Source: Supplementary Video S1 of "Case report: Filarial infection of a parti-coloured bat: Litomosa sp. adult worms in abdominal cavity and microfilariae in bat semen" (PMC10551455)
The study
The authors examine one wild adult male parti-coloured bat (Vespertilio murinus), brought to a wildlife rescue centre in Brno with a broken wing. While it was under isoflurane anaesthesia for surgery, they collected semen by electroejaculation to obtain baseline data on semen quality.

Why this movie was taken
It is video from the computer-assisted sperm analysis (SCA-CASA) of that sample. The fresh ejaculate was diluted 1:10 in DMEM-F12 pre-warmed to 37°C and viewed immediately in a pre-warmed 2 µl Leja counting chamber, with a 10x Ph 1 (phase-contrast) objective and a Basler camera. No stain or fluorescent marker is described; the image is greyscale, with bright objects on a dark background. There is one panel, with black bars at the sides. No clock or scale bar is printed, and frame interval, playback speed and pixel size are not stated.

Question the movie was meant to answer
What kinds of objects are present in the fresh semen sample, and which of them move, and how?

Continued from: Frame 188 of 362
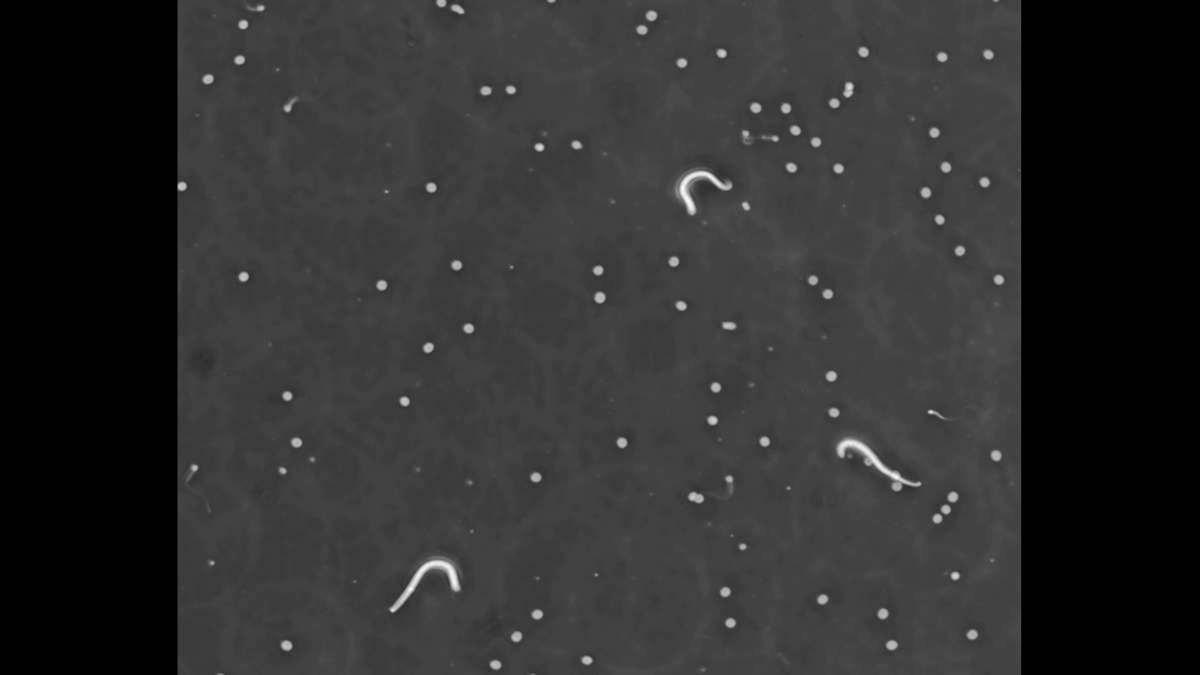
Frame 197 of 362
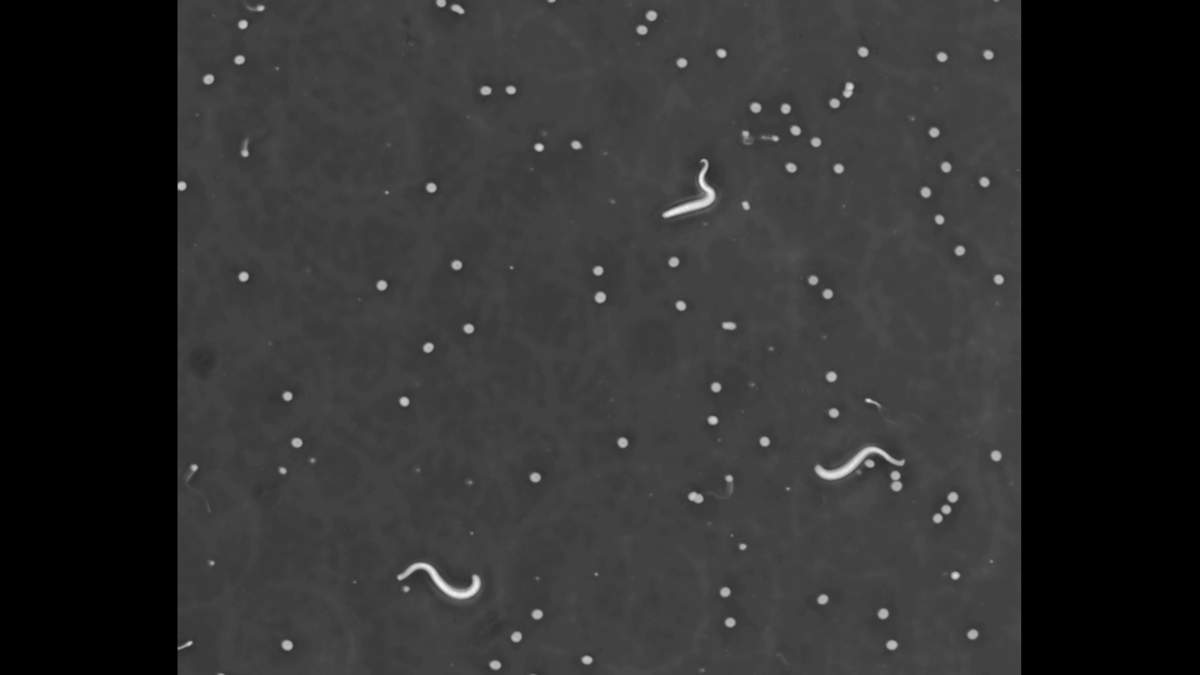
The lower-right worm keeps to a nearly regular undulation. Its opposed bends swap sides, deepen into a hook, then return through nearly the same pair of postures within about six frames, the same pace as before, so dorsal and ventral muscle are probably alternating under a repeating motor rhythm. It gains only about an eighth of a body length, blunt end first, while the round cell its body repeatedly overlaps stays almost in place.

The upper worm shows that different body regions can bend separately: it straightens its front half and largely holds it while the thin rear folds back, then swings out to the opposite side. This tail lashing adds little travel. The lower-left worm alternates S shapes and hooks, and creeps forward by about an eighth of a body length too.

Two sperm each swim roughly 0.6 worm lengths. The right-hand one rocks its midpiece while rising gently, and the upper-left one now descends more steeply, continuing its curve. Another appears at the lower-left edge. The non-progressive sperm remain unchanged.

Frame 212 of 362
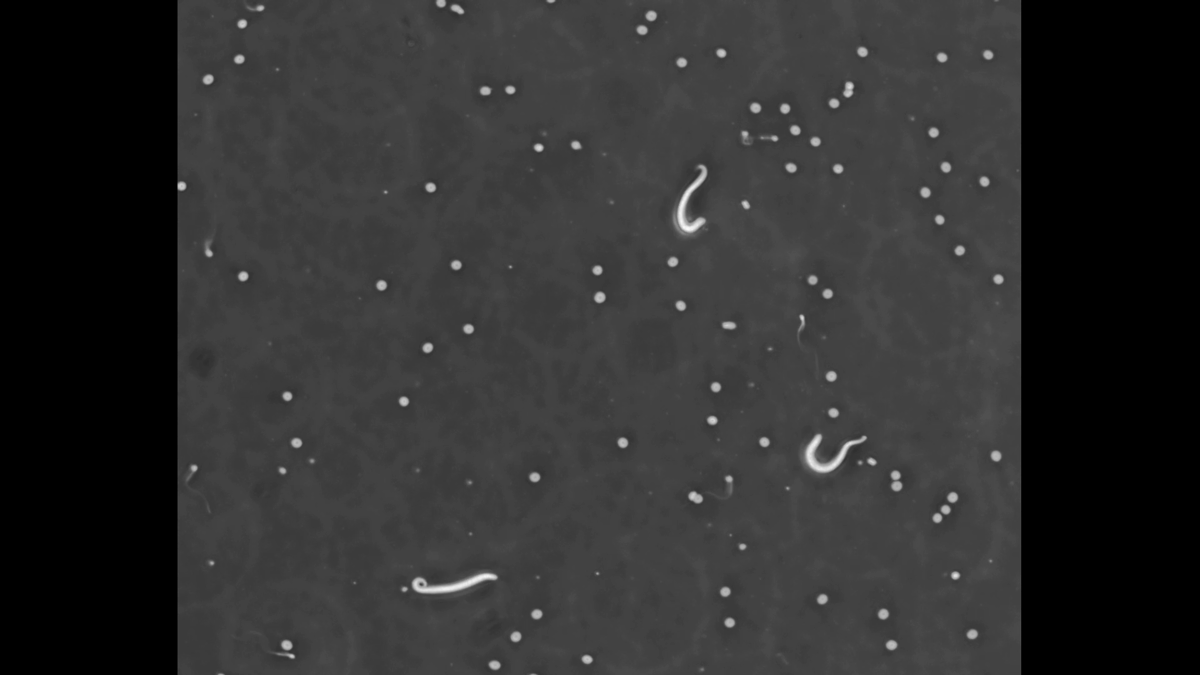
The lower-right worm keeps its repeating motor rhythm and converts part of it into travel. It switches between cup and arch at least twice, as alternating dorsal and ventral contraction would produce, and advances about a third of a body length, blunt end first. As its tail sweeps clear of the round cell it had been overlapping, that cell turns from round to a narrow bar without leaving its place. A sphere cannot do this; a disc rolled on edge by the moving tail or the fluid around it can, so the cell is flat, as an erythrocyte would be. It was not dragged along, so it had not adhered to the worm.

The upper worm flips curvature so fast that both ends smear while its middle stays sharp. Opposite swings like these largely cancel, and it gains little ground. The lower-left worm passes through a cup, an arch and a near-ring, then extends with its thin end tightly curled, moving only about a tenth of a body length.

Three sperm each swim about one worm length. The right-hand one turns upward and crosses a round cell without displacing it, probably at another depth. The upper-left sperm keeps descending, and the third reaches a round cell near the lower-left edge. The non-progressive sperm remain unchanged.

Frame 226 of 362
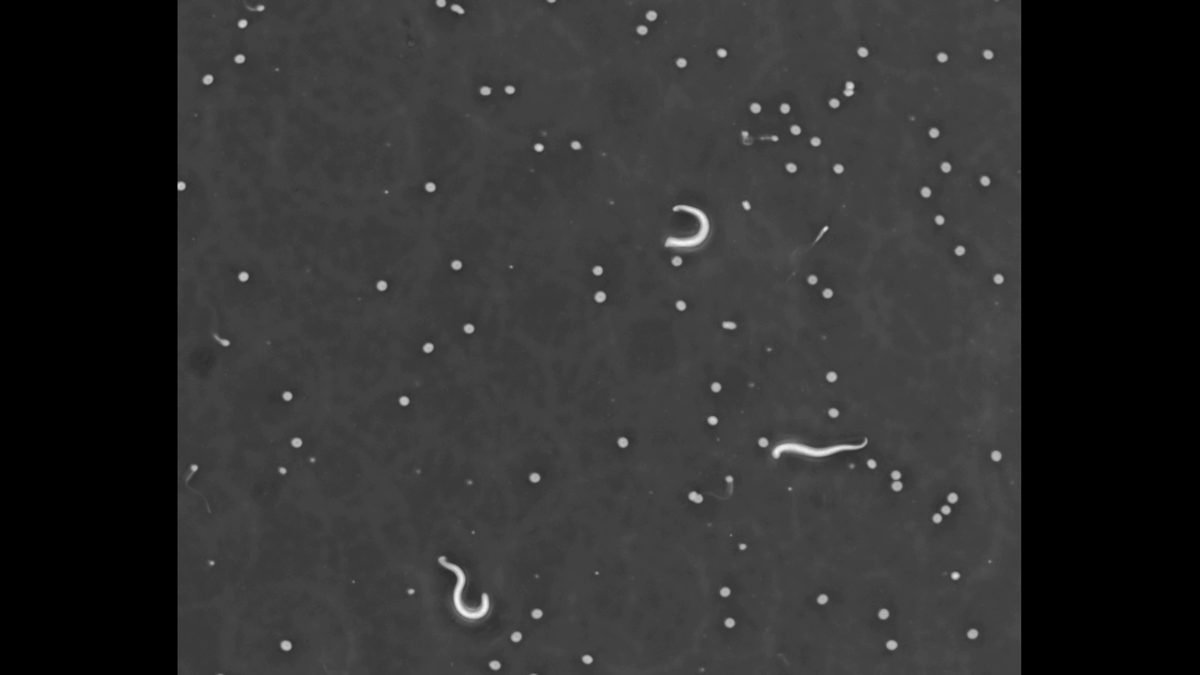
The upper worm turns its bending into modest travel, gaining about a quarter of a body length, blunt end first. Its head comes up against a round cell, which shifts only slightly before the worm folds into a C. The lower-right worm swings between cup and arch, then briefly bends only its tail while the front stays nearly straight, so front and rear muscles can act separately here too. Its head reaches another round cell, but mostly because the body uncurls; the worm as a whole advances little. The lower-left worm passes through S, arch and tight fold, again with little gain.

Two sperm each swim about one worm length, turning in opposite senses: the right-hand one veers from upward to up and right, the left one from downward to down and right. Such opposite turning argues against a shared current and fits individual flagellar asymmetries. The right-hand sperm passes a round cell without shifting it. A third leaves at the bottom; the non-progressive sperm remain unchanged.

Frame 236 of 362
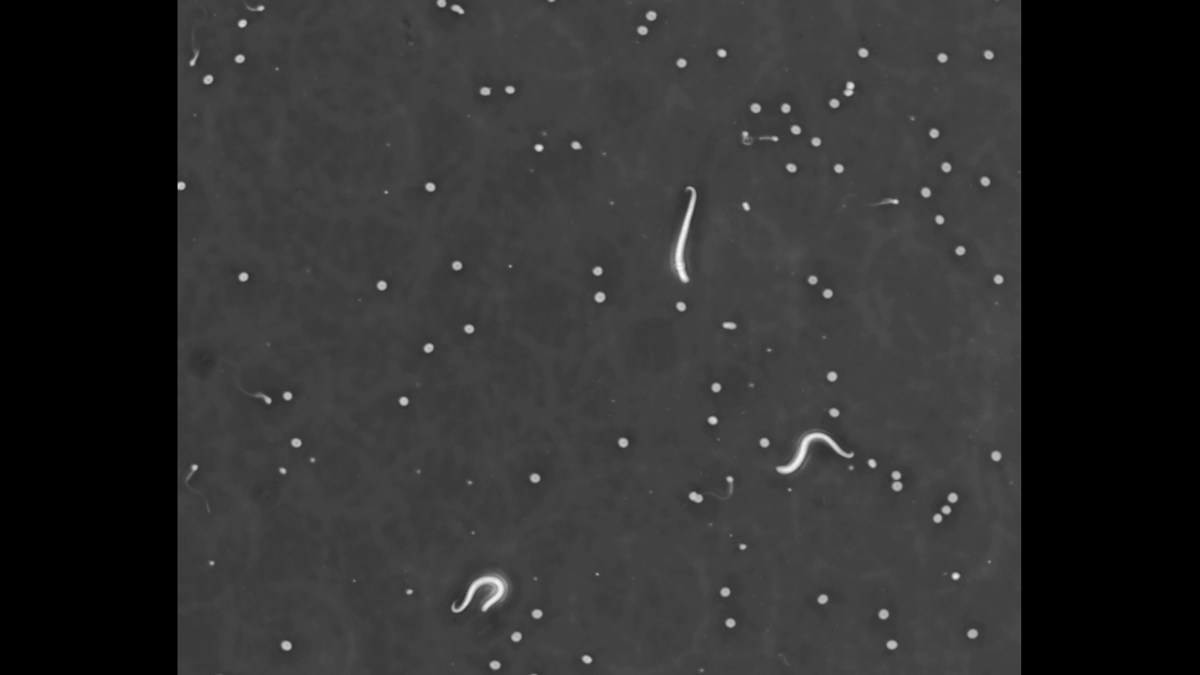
The upper worm again bends its front and rear separately. It springs from a C to nearly straight, then keeps its front half fairly straight while the rear folds and opens, ending extended. Its head pushes beyond the round cell it had met, but most of that reach is uncurling; the body as a whole gains little. The cell stays nearly in place and the worm ends up lying over it, so the pair probably sit at different depths and the cell was no real obstacle. The lower two worms flip repeatedly between cup and arch; the lower-right one hardly moves, while the lower-left one creeps forward by about a sixth of a body length.

The sperm do better over the same time. Two swim about two-thirds of a worm length each: the right-hand one keeps veering in the same sense, from up and right to almost level, as a lasting beat asymmetry would produce, and the left one reaches a round cell without having shifted it. A third enters at the upper left, swimming downward head first. The non-progressive sperm keep their tail shapes.

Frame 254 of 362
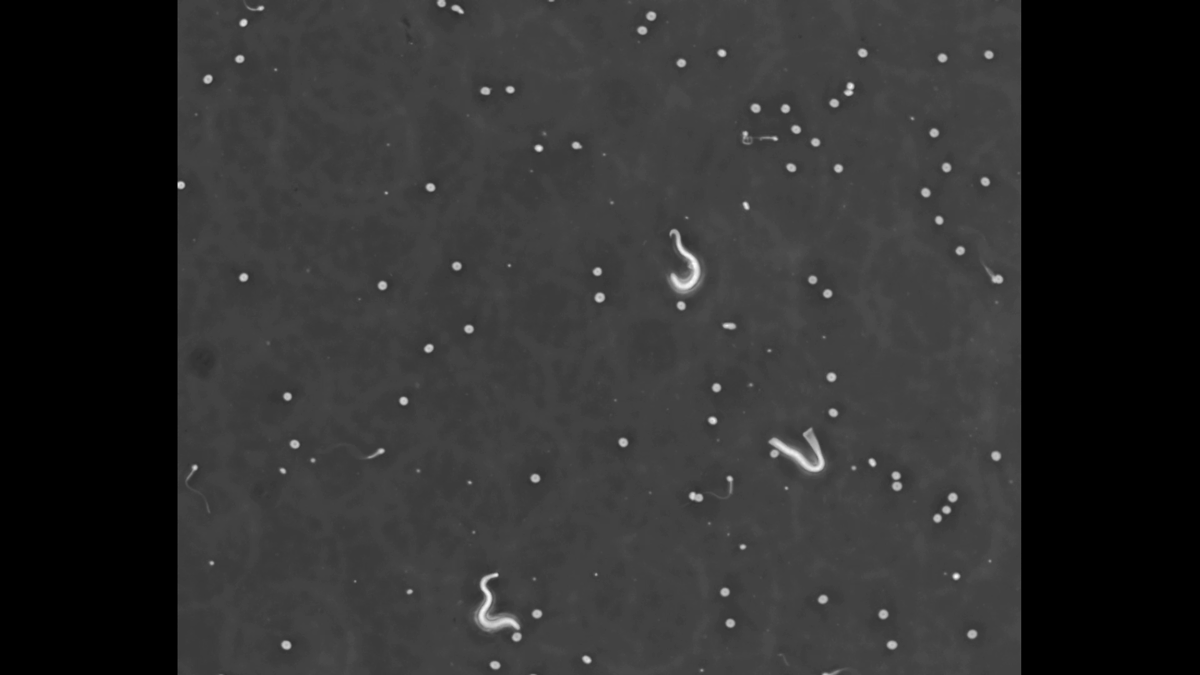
The lower-right worm now delivers real force to a round cell. As it flips from cup to arch, the cell its head had reached shifts by about a diameter, so the two lie close enough to interact, directly or through the fluid. That cell does not return, as expected of a passive body in thin fluid. The worm then stretches almost straight with shallow waves and folds into a V, its tail moving fast enough to smear, but gains little ground.

The upper worm holds nearly straight, then bends its front into a C and draws its rear after it, advancing about a quarter of a body length, blunt end first. The lower-left worm swings its blunt end over a stationary round cell. Its step is small, but with the previous ones it has crept about two-thirds of a body length since frame 188.

Two sperm each swim a little over one worm length. The left one levels out, completing a full circle since it first passed the lower-left worm; the right-hand one, now heading down and right, turns the other way and has nearly closed its own smaller circle since it came back into view. The focus also shifts here, and the two respond oppositely: the left sperm, the round cells and the non-progressive sperm sharpen while the right-hand one softens. The two loopers therefore swim at different depths, the left one probably nearer the surface where the passive cells lie. The upper-left sperm exits and another appears at the bottom; the non-progressive sperm remain unchanged.

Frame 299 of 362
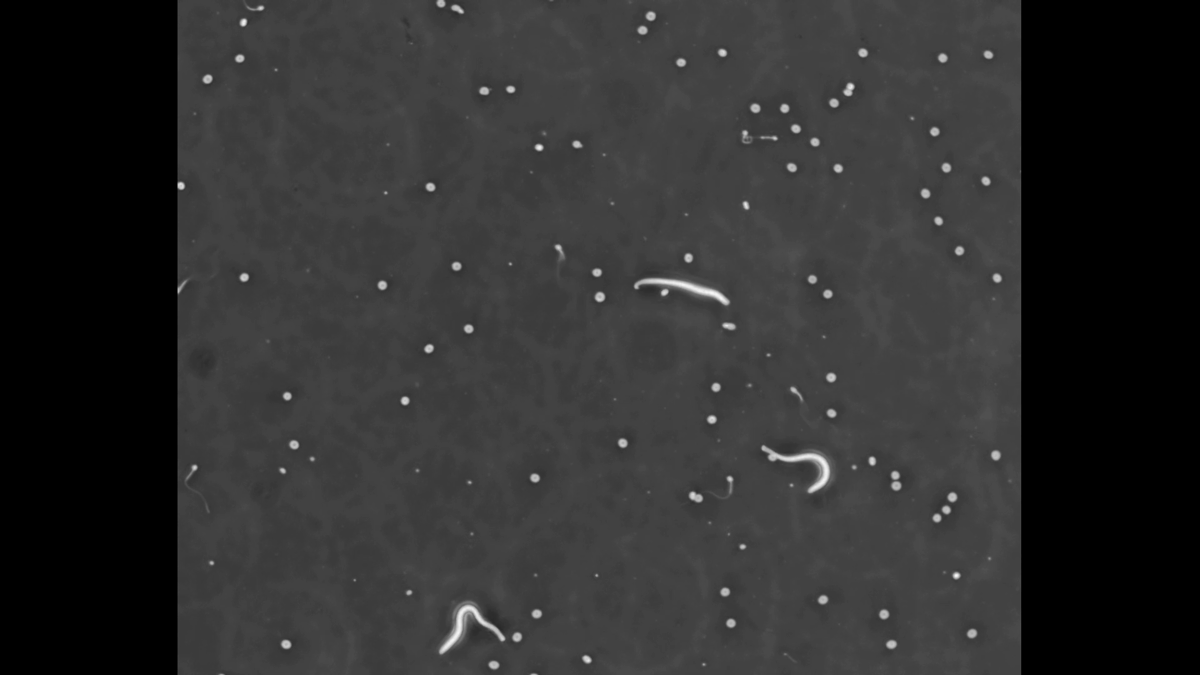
Both looping sperm simply carry on round. The right-hand sperm turns from down through left to up and left, starting another circle in the sense it has kept since the opening frames, while the left one swings from rightward to upward in the opposite sense. Each covers about three worm lengths at an unchanged pace. In other mammals, an asymmetric flagellar waveform makes a sperm that does not roll swim in circles (PMC4354980). The same asymmetry seen from opposite chamber walls would give opposite senses, and these two cells lie at different depths, so that explanation is now the likelier one. A third sperm enters at the upper left and curves back out.

The upper worm folds repeatedly, then stretches almost straight about a quarter turn from its earlier extended axis, so folding again helps it reorient. Its head meets a round cell, which turns narrow and ends about two diameters away, again behaving as a disc tipped on edge. A cell it had covered reappears nearly in place. The lower-left worm advances about a quarter of a body length, blunt end first, while turning back from its previous direction; the lower-right one gains less. The non-progressive sperm remain unchanged.

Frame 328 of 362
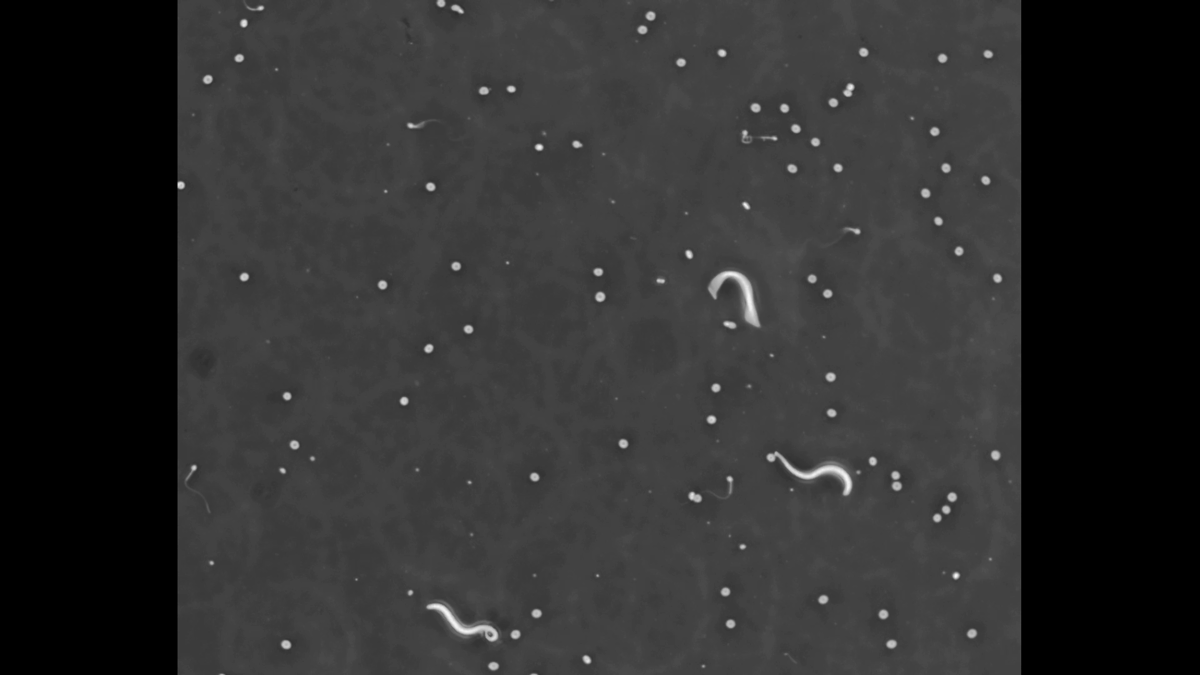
Both looping sperm keep turning in their established senses, so the curvature is a stable feature of how each swims. The right-hand sperm veers from up and left through upward to nearly rightward, completing another full turn of heading. The other turns oppositely, from upward to leftward. Each covers nearly two worm lengths, head leading. The sperm at the left edge leaves, and the non-progressive ones keep their tail shapes.

The upper worm folds, hooks its front, straightens and arches, advancing about half a body length, blunt end first, one of its best gains so far. Two round cells left behind its tail are affected. One, already narrowed by the worm's head, is pushed about a diameter as the tail passes over it and then lies fully edge-on with a two-lobed outline; the other, round until now, narrows in place. Thick rims around a thin centre would give two lobes in side view, which strengthens the case for biconcave erythrocytes over spherical cells. Contact or fluid stirred by the thrashing probably tipped them. The lower-right worm's tail uncovers another cell left in place. It and the lower-left worm bend repeatedly for little gain.

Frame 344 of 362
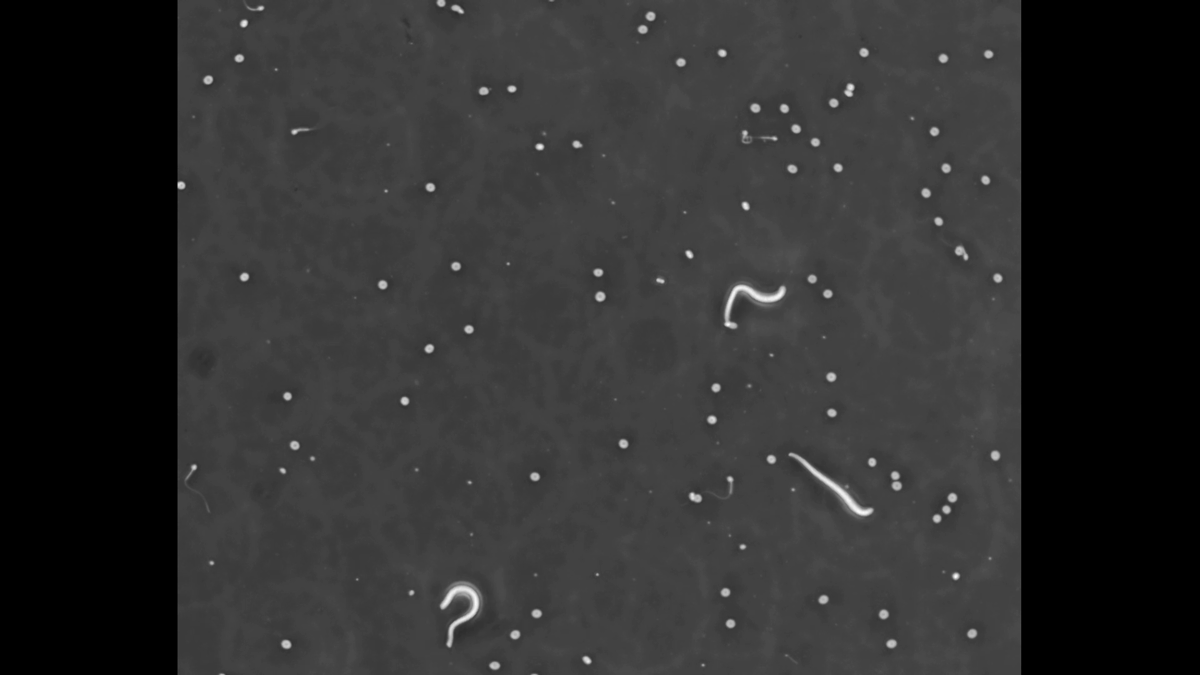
The lower-right worm keeps its repeating motor rhythm: it goes through one S-shape, the opposite S and a tight hook, then nearly the same two S-shapes again before stretching straight. Dorsal and ventral muscle are probably alternating along the body. It advances about a fifth of a body length, blunt end first, and its tail clears a round cell that stays in place. The upper worm gains only about a tenth while its thin end curls, folds back against the body and uncurls. That tail ends against another elongated cell, one that was already elongated in the first frame, and does not displace it. The two recently tipped cells lie out of reach behind the worm and stay narrow, so their tilt outlasts the strokes that produced it. The lower-left worm uncoils, reaches a round cell with its thin end, then folds again after shifting only about an eighth of a body length.

Both looping sperm cover a little over one worm length and keep their opposite turning senses: the right-hand one veers downward and crosses a round cell without shifting it, while the left one begins to descend. The non-progressive sperm are unchanged.

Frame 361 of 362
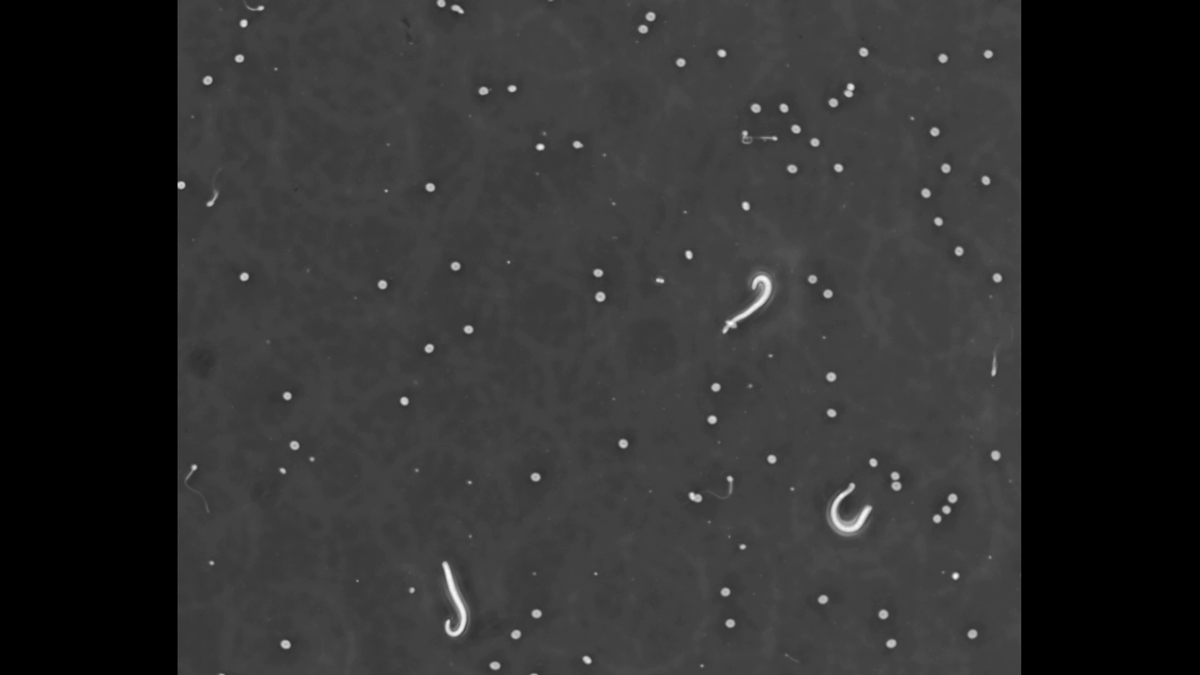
The two ways of moving still differ sharply. Both looping sperm cover a little over one worm length, head leading, and keep their opposite turning senses: the right-hand one now heads almost straight down, the left one down and left. The lower-right worm shifts about a quarter of a body length, and mostly its rear is drawn up toward the front as it folds from straight into a hook, then goes from cup to arch to cup. The lower-left worm uncoils and swings its blunt end fast enough to smear, then curls its thin end. The upper worm goes from S to fold to hook, its tail lying over a narrow cell that stays put. Neither makes clear net progress.

The non-progressive sperm never changed tail shape, so they are probably immotile, and round cells moved only near swimmers or worms. With round cells about 6 µm wide, typical of mammalian erythrocytes, the worms would be roughly 65 µm long, plausible for small microfilariae. Movement alone cannot confirm either identity.

